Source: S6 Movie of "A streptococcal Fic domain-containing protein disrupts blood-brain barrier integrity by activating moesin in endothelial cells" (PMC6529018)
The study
Streptococcus equi subsp. zooepidemicus can cause meningitis. The authors study BifA, a Fic domain-containing protein of this bacterium, and test what the purified protein does to cultured human brain microvascular endothelial cells (hBMECs), used as a model of the blood-brain barrier.

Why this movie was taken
It is one of two mock control movies (DMEM medium only, no BifA), to compare with monolayers given BifA or a BifA H247A mutant. The hBMECs were grown 7–9 days to confluence on glass-bottom plates and filmed at 37°C, 5% CO2, with a 20×/0.50 lens. Single grey panel, apparently transmitted light; no fluorescent marker is described. The red number is time, in minutes according to the caption; it reads 0 in the first frame and 334 in the last. The methods state one image per 30 s for 300 min, which does not match the clock and the 180 frames, so the exact interval is unsure. Scale bar 50 µm.

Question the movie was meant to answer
How do the cells and the monolayer look over several hours when only medium is added?

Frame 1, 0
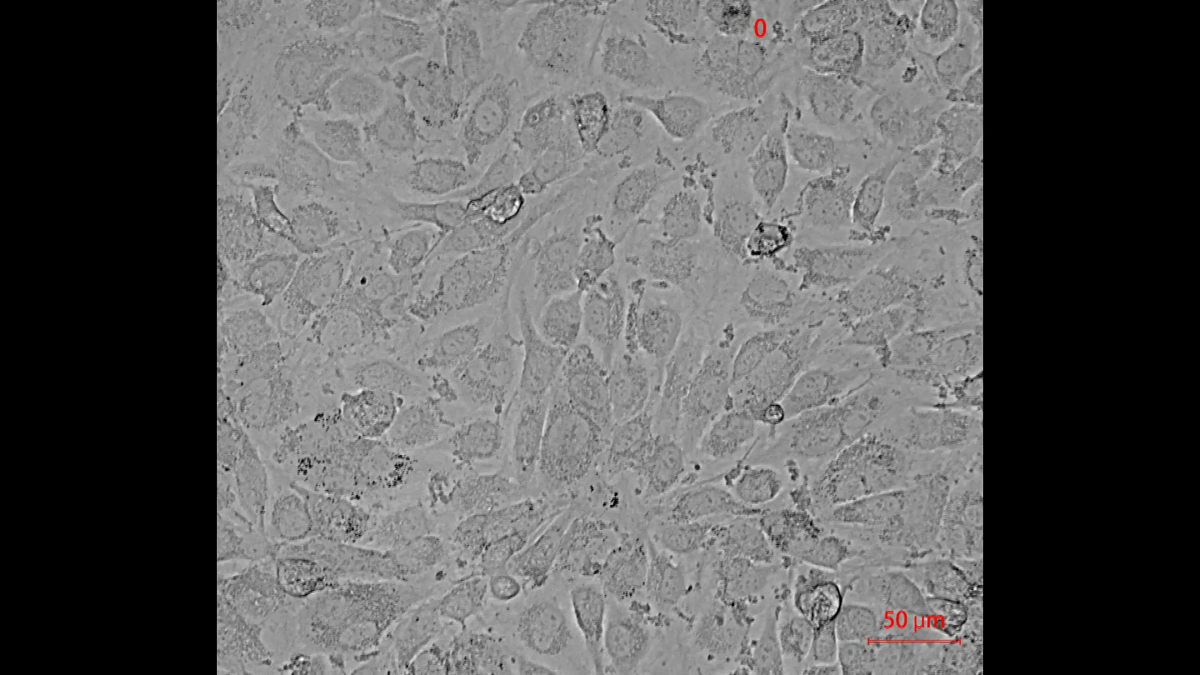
These human brain microvascular endothelial cells have grown into a crowded, adherent sheet, the culture stand-in for the blood-brain barrier. In brain capillaries, such cells seal their borders with tight and adherens junctions (claudin-5, occludin, VE-cadherin) anchored to cortical actin. The balance between that adhesion and actomyosin tension, tuned largely by Rho-family GTPases, decides whether the sheet stays closed or pulls apart. The study asks whether the bacterial protein BifA upsets this; Fic domains commonly modify host proteins, often by AMPylation, and His247 is probably catalytic. Here the cells receive only medium, so this movie records their baseline behaviour.

At the start most cells are flat and well spread, with oval nuclei, visible nucleoli and a granular perinuclear cytoplasm, probably rich in mitochondria and vesicles. Their thin edges merge into the smooth areas between cell bodies, so junctions and narrow gaps cannot be judged without a label. The sheet is not uniform: polygonal cells sit among spindle-shaped ones with long processes, and one cell at the left is packed with dark granules, perhaps lysosomes or lipid. A few rounded, refractile cells are probably dying, detaching or dividing; one frame cannot tell which. Such scattered cells predate any later change.

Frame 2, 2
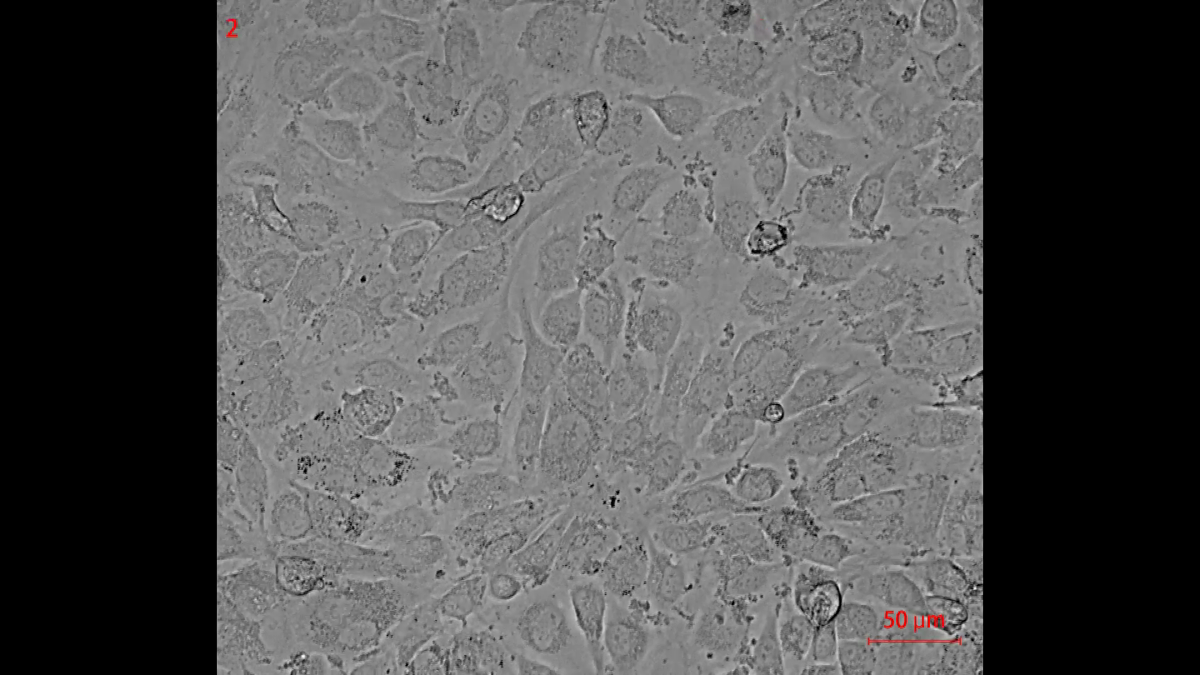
The sheet holds its arrangement over these two minutes: the endothelial cells keep their neighbours, outlines and long processes, and no cell visibly detaches or divides. This is expected if adhesion and contractile tension are near balance, because cultured endothelial cells usually crawl too slowly to shift noticeably in so short a time. It says little yet about stability over hours.

Inside the cells, the fine granules around some nuclei are slightly rearranged, clearest in the large granular cell at the lower right. Motor-driven transport of vesicles and mitochondria along microtubules could do this within minutes, although a small focus change could look similar. The rounded, refractile cells and the small sphere beside the spindle-shaped cell remain in place, so they are still attached or resting on the sheet. Two minutes is too short to separate dying cells from dividing ones.

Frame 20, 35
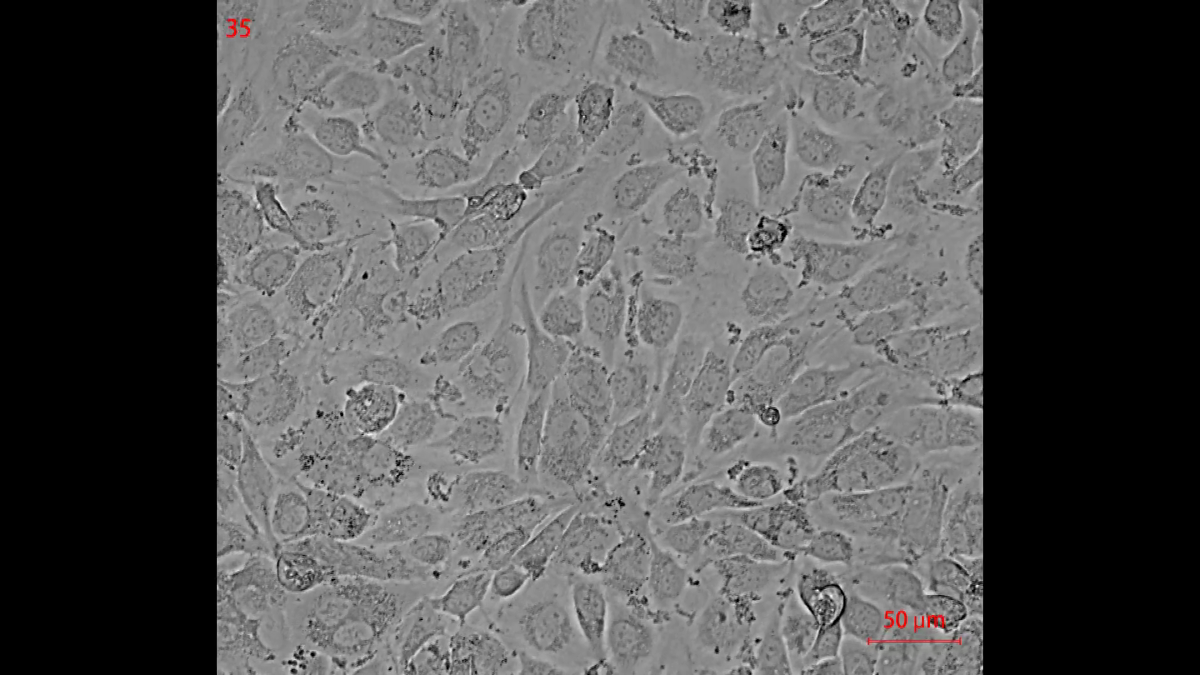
The endothelial cells keep their neighbours and stay attached, but many pull in and reshape their edges, so the resting sheet is not motionless. The change is gradual and patchy: an upper-left cell narrows and keeps a thin tail, a star-shaped cell near the centre becomes compact, and the cells around the small clear area below centre taper more sharply toward it. Local actomyosin contraction and adhesion turnover probably drive this, perhaps prompted by the switch to plain medium. A slit beside one cell above that clear area brightened early, then narrowed, so it was not a steadily growing gap. Part of the sharper outlining may be focus, and the smooth areas may still hold thin lamellae, so barrier loss cannot be inferred.

The dark granules in the clear area spread apart, either moving inside a thin cell or as loose material on top. The main rounded cells neither divide nor detach; half an hour without visible cleavage makes mitosis less likely but does not exclude it.

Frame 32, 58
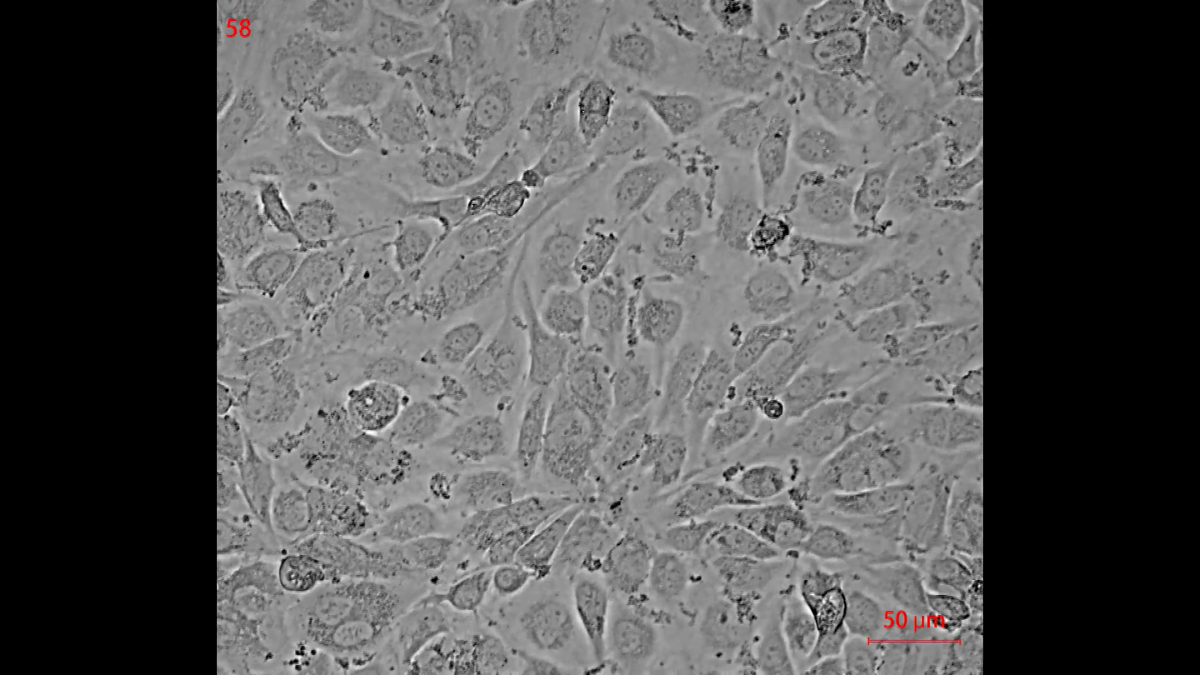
The endothelial sheet keeps remodelling its edges without coming apart, and some of this shape change is reversible. The upper-left cell that had drawn out a thin tail broadens again and largely takes the tail back, as expected if contraction and renewed spreading alternate, probably through shifting actomyosin tension and Rac-driven protrusion. In the lower right, several cells instead become narrower and more sharply bordered, so neighbouring regions are not in step. Bright seams there could be thicker, retracted edges or small separations; focus may add to them, and junctions remain unseen.

The refractile cell near the lower-right edge partly loses its rounded blister, mostly late in the interval, and becomes more angular. Pressure-driven blebbing followed by cortical contraction could do this, but so could a collapsing membrane on a dying cell. The large round cell at the left still shows no cleavage after nearly an hour, making ordinary mitosis unlikely. The granules in the clear area gather again, so their earlier spreading was not a steady dispersal.

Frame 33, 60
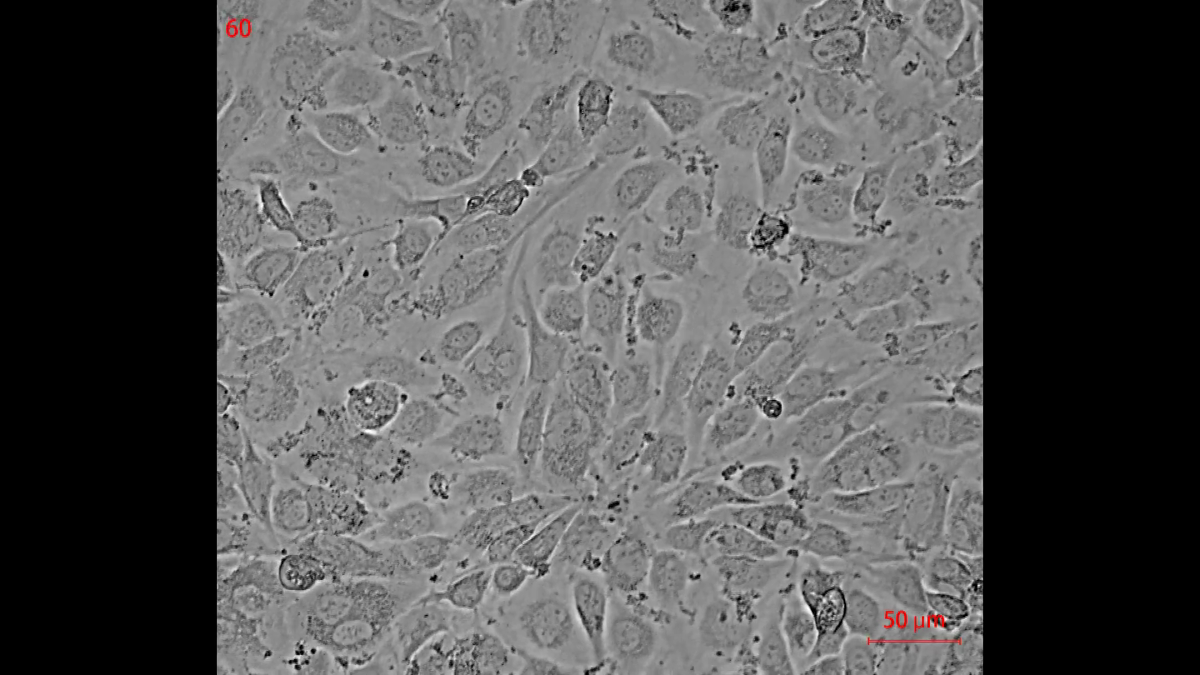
The endothelial sheet stays essentially unchanged over these two minutes: the cells keep their neighbours, tapered edges and long processes, and no cell visibly divides, detaches or opens a new gap. The slower edge remodelling of the past hour therefore does not appear as sudden contraction here, which fits adhesion and actomyosin tension remaining close to balance on this timescale.

Near the centre, the bright slits between elongated cells neither widen nor close clearly, and the rows of dark granules beside the cell bodies keep their order. Those granules are probably debris or shed vesicles stuck to the sheet or lodged along cell borders, since freely floating material would be expected to drift. The refractile lower-right cell keeps its angular form, so its blister does not visibly re-expand, but this cannot separate recovery from dying. The round cell at the left still shows no cleavage.

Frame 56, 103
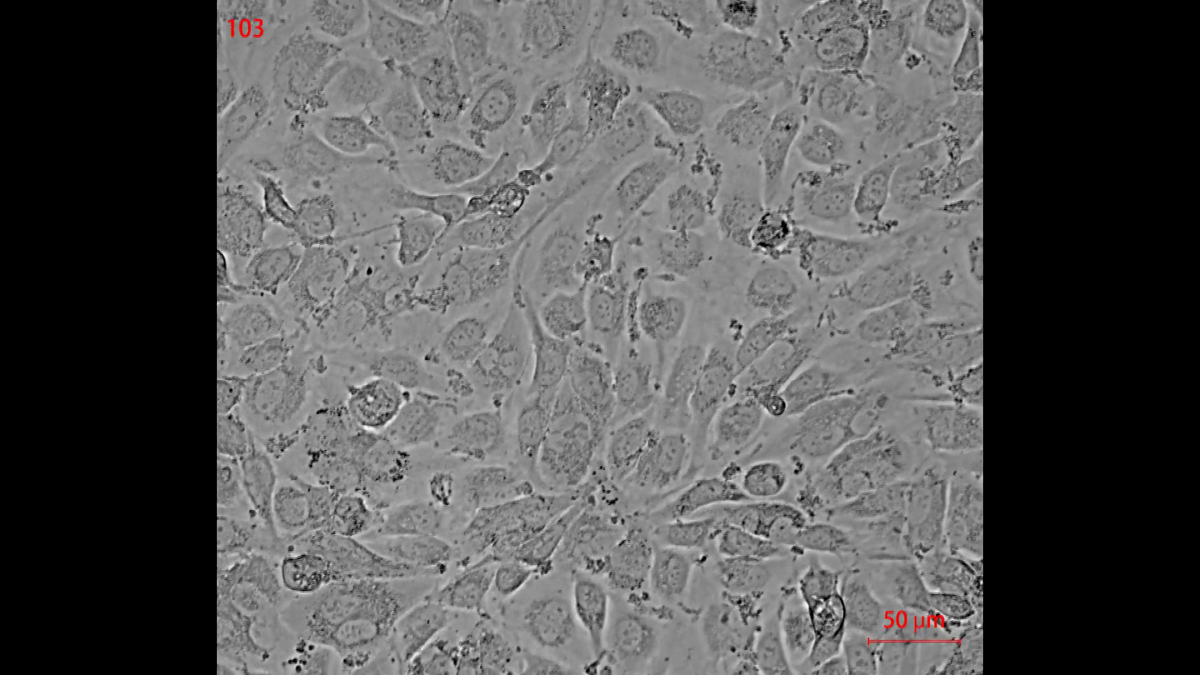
Contraction and renewed spreading continue side by side in the endothelial sheet, and one compact cell now shows it can recover. Near the top centre, a narrow, dark-edged cell stays compact for roughly the first 15 minutes, then progressively broadens into a flat, granular cell. Its refractility therefore reflected a reversible, thick shape, which corrects my early view that such cells were probably dying, detaching or dividing. Rac-driven lamellipodia and new integrin adhesions probably power this spreading.

Right of the small clear area, neighbouring cells do the opposite: two become more slender and sharply bordered, and the oval cell above them rounds up. Actomyosin tension probably dominates there, although the bright seams still cannot be read as open junctions. At the lower left, a granular cell also becomes more compact. The upper-left cell draws out a tail again, so its shape fluctuates rather than simply recovering. The large round cell at the left shows neither cleavage nor detachment.

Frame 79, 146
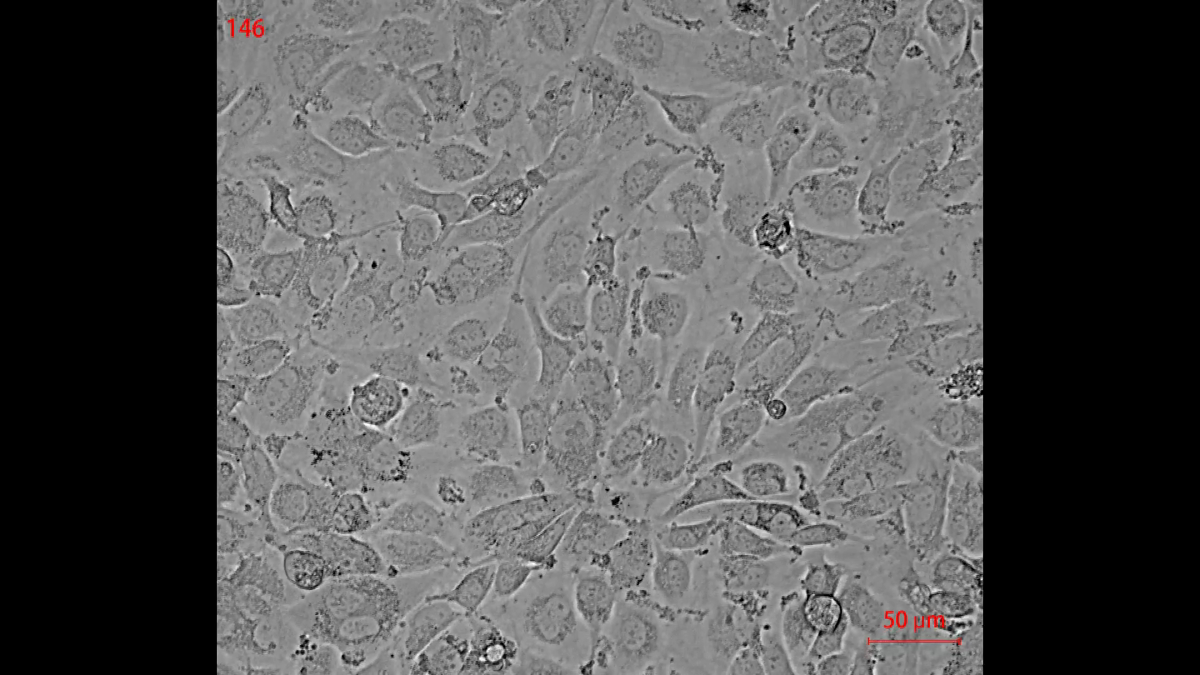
Three endothelial cells probably begin to die in this interval while the sheet around them holds. At the lower right, a thin triangular cell beside the refractile cells gives way at 110: a clear sphere appears at its tapered end, is about 11 µm across two minutes later, and the cell's outline fades, leaving a small cluster of vesicles by 146. At the bottom edge, left of centre, a spread granular cell pulls in at 134, is a heap of beads by 136 and bears a large clear sphere by 138-140. At the right edge, a dark tapered body thickens from about 131 and is a cluster of dark knobs by 142.

Such abrupt collapse fits apoptosis, in which caspase-cleaved ROCK1 drives forceful contraction and blebbing (PMC8087448). Vigorous blebbing without death could look similar, and no caspase or permeability marker is present. Untreated confluent brain endothelial cells derived from stem cells also lose some cells this way (PMC5543552), so medium alone need not mean zero death.

Right of the clear area, the rounded oval cell flattens somewhat, so its contraction is partly reversible, while its slender neighbours stay sharply bordered. The nearby dark granules draw into a small clump.

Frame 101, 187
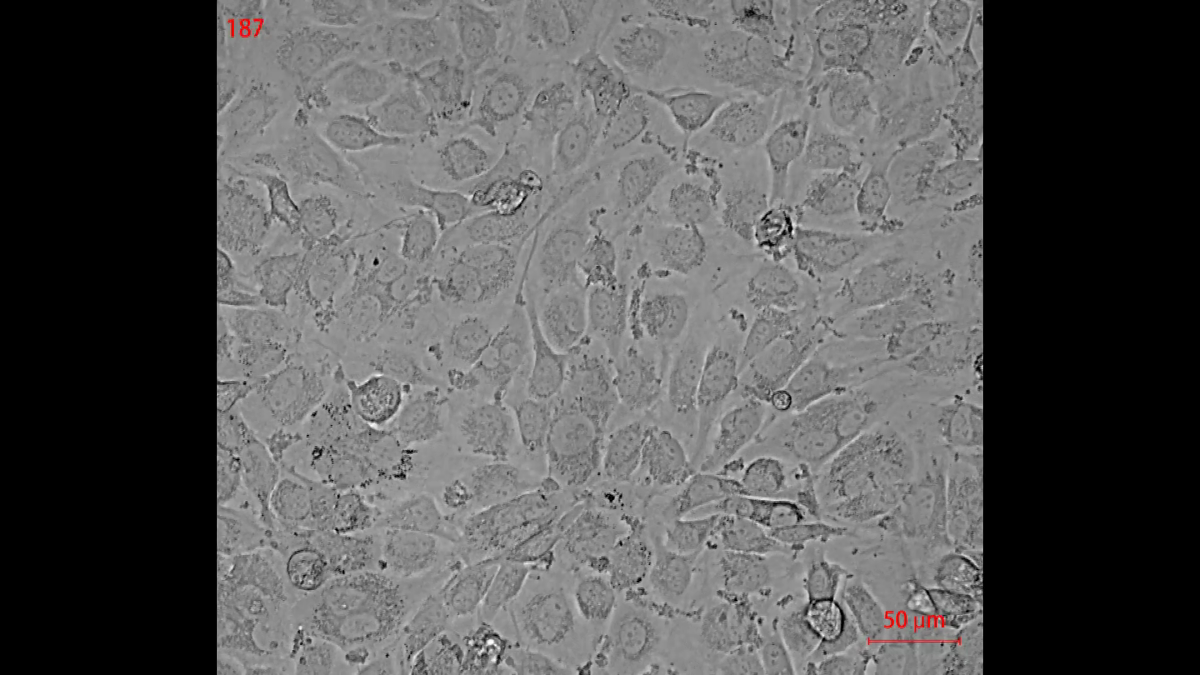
The probably dying endothelial cell at the right edge leaves its place early, and its neighbours keep the sheet closed as far as can be seen. The knobbed cluster shifts to the field edge by 149-153 and only a dark remnant remains by 159, so its adhesions probably failed as it contracted. No obvious hole is left behind. Thin lamellae of neighbouring cells may already have lain beneath it, as in other epithelial and endothelial sheets that extrude dying cells, but detachment and sliding out of view cannot be separated.

The other two collapsed cells stay in place. At the bottom edge, the beaded remnant carries a clear sphere that shrinks, brightens and re-forms, so some contractility or swelling continues in the fragments; the cell does not spread again. The lower-right remnant settles into a group of vesicles.

Elsewhere contraction relaxes. Right of the clear area, the left slender cell broadens and the lower spindle cell loses its sharp outline, while the dark-edged cell between them stays contracted and the oval cell remains compact. A narrow cell at the far upper left also softens its border, probably through renewed Rac-driven spreading. The large round cell at the left still neither divides nor detaches.

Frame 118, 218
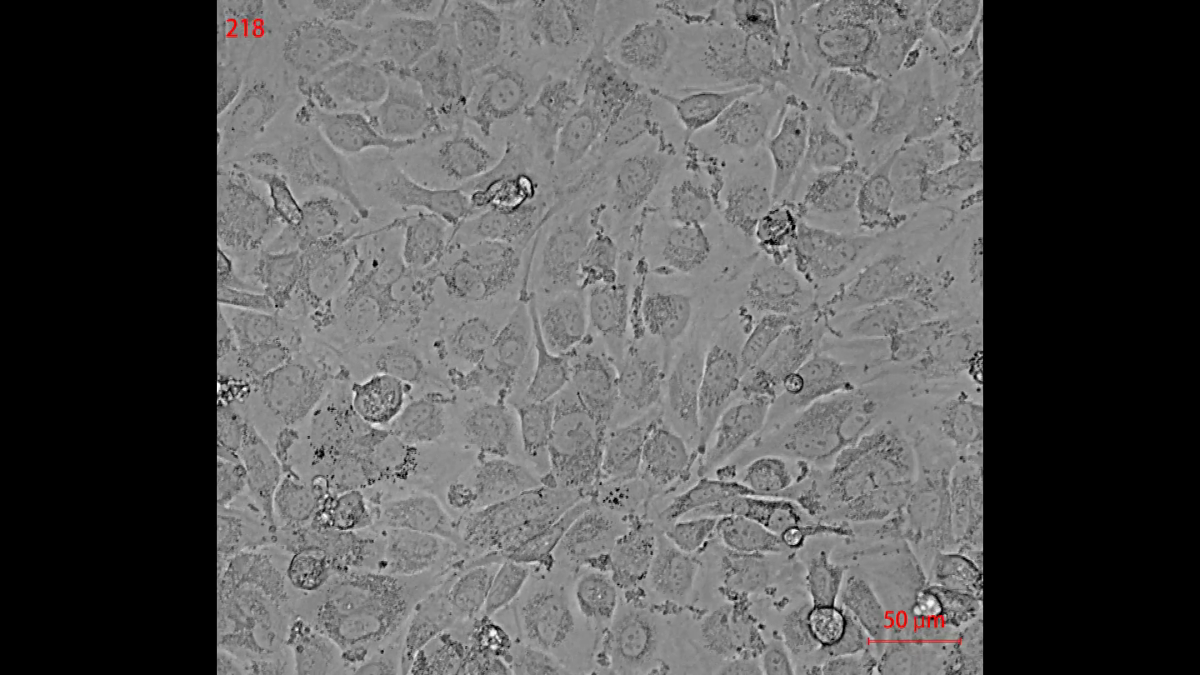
Three more endothelial cells probably enter the blebbing phase of death within about 15 minutes, each in a sheet that otherwise holds together. Right of the clear area, the lower spindle cell, with its own oval nucleus, lies beside the dark-edged cell until 187. Knobs appear at its tip by 188, and at 192 its body has become a clear sphere with a string of dark knobs. By 218 the string has drawn into one thin strand, while the dark-edged neighbour keeps its nucleus and shape. Such beaded strands also form in dying monocytes, where the beads are shed as apoptotic bodies (PMC4490561).

At the lower left, the thin granular area between a round-nucleus cell and a compact granular cell breaks into clear vesicles from 198 and is a tight cluster by 207. Both neighbours keep their outlines, so this was probably a separate flat cell. At the left edge, a dark-bordered cell still present at 198 is a cluster of refractile knobs by 200-202.

The left slender cell draws out dark, tapered edges again, so its spreading was temporary. The small sphere beside the spindle-shaped cell moves steadily about 10 µm, perhaps carried by surface actin flow. The large round cell stays unchanged.

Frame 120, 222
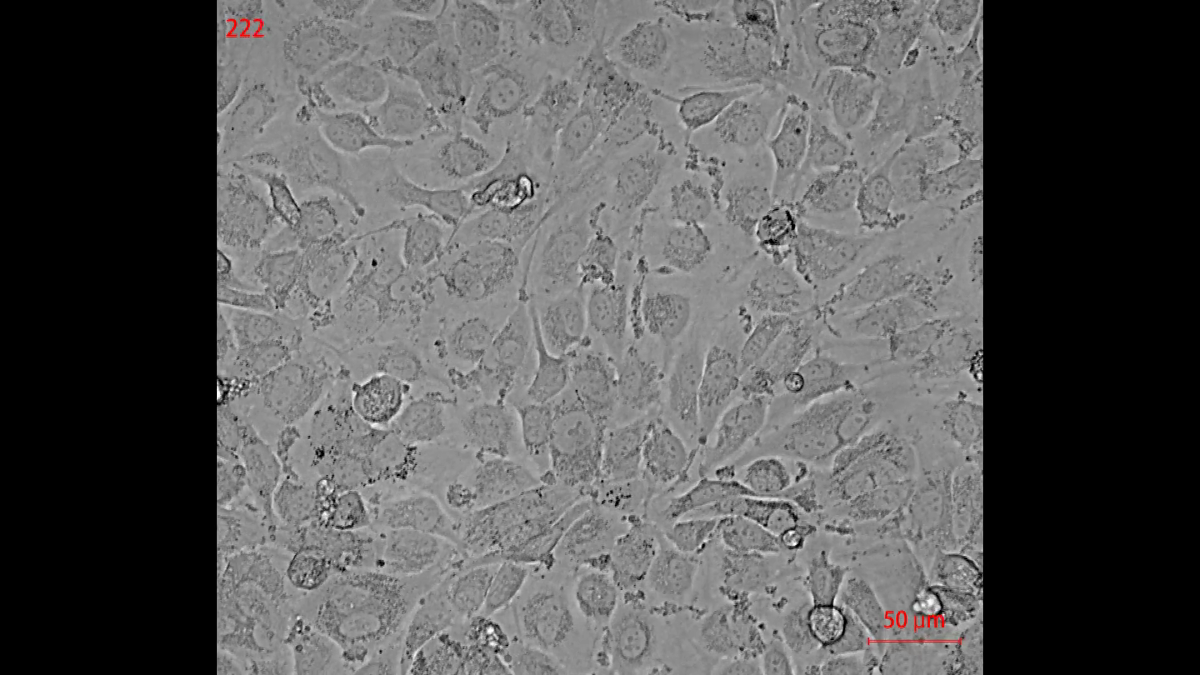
The collapsed spindle cell right of the clear area loses the last strand joining its remnants. The strand is intact at 218, thinned at 220, and by 222 only a short stub remains on the clear sphere, with a detached fragment lying where the far end had been. Residual actomyosin contraction probably pulled on a tip still held by adhesions until the strand broke or thinned beyond resolution. In dying monocytes, beads are likewise sheared off such strings to become apoptotic bodies (PMC4490561), so this looks like a late step of fragmentation in a cell that had already lost its nucleus and spread shape.

The dark-edged cell beside it keeps its round nucleus and borders, so neither the break nor the adjoining sphere belongs to it. At the lower left, the vesicle cluster between the two intact cells persists and its larger sphere shrinks slightly. The knobbed remnant at the left edge stays where it was. Neighbouring cells hold their positions, so the tension release stays local.

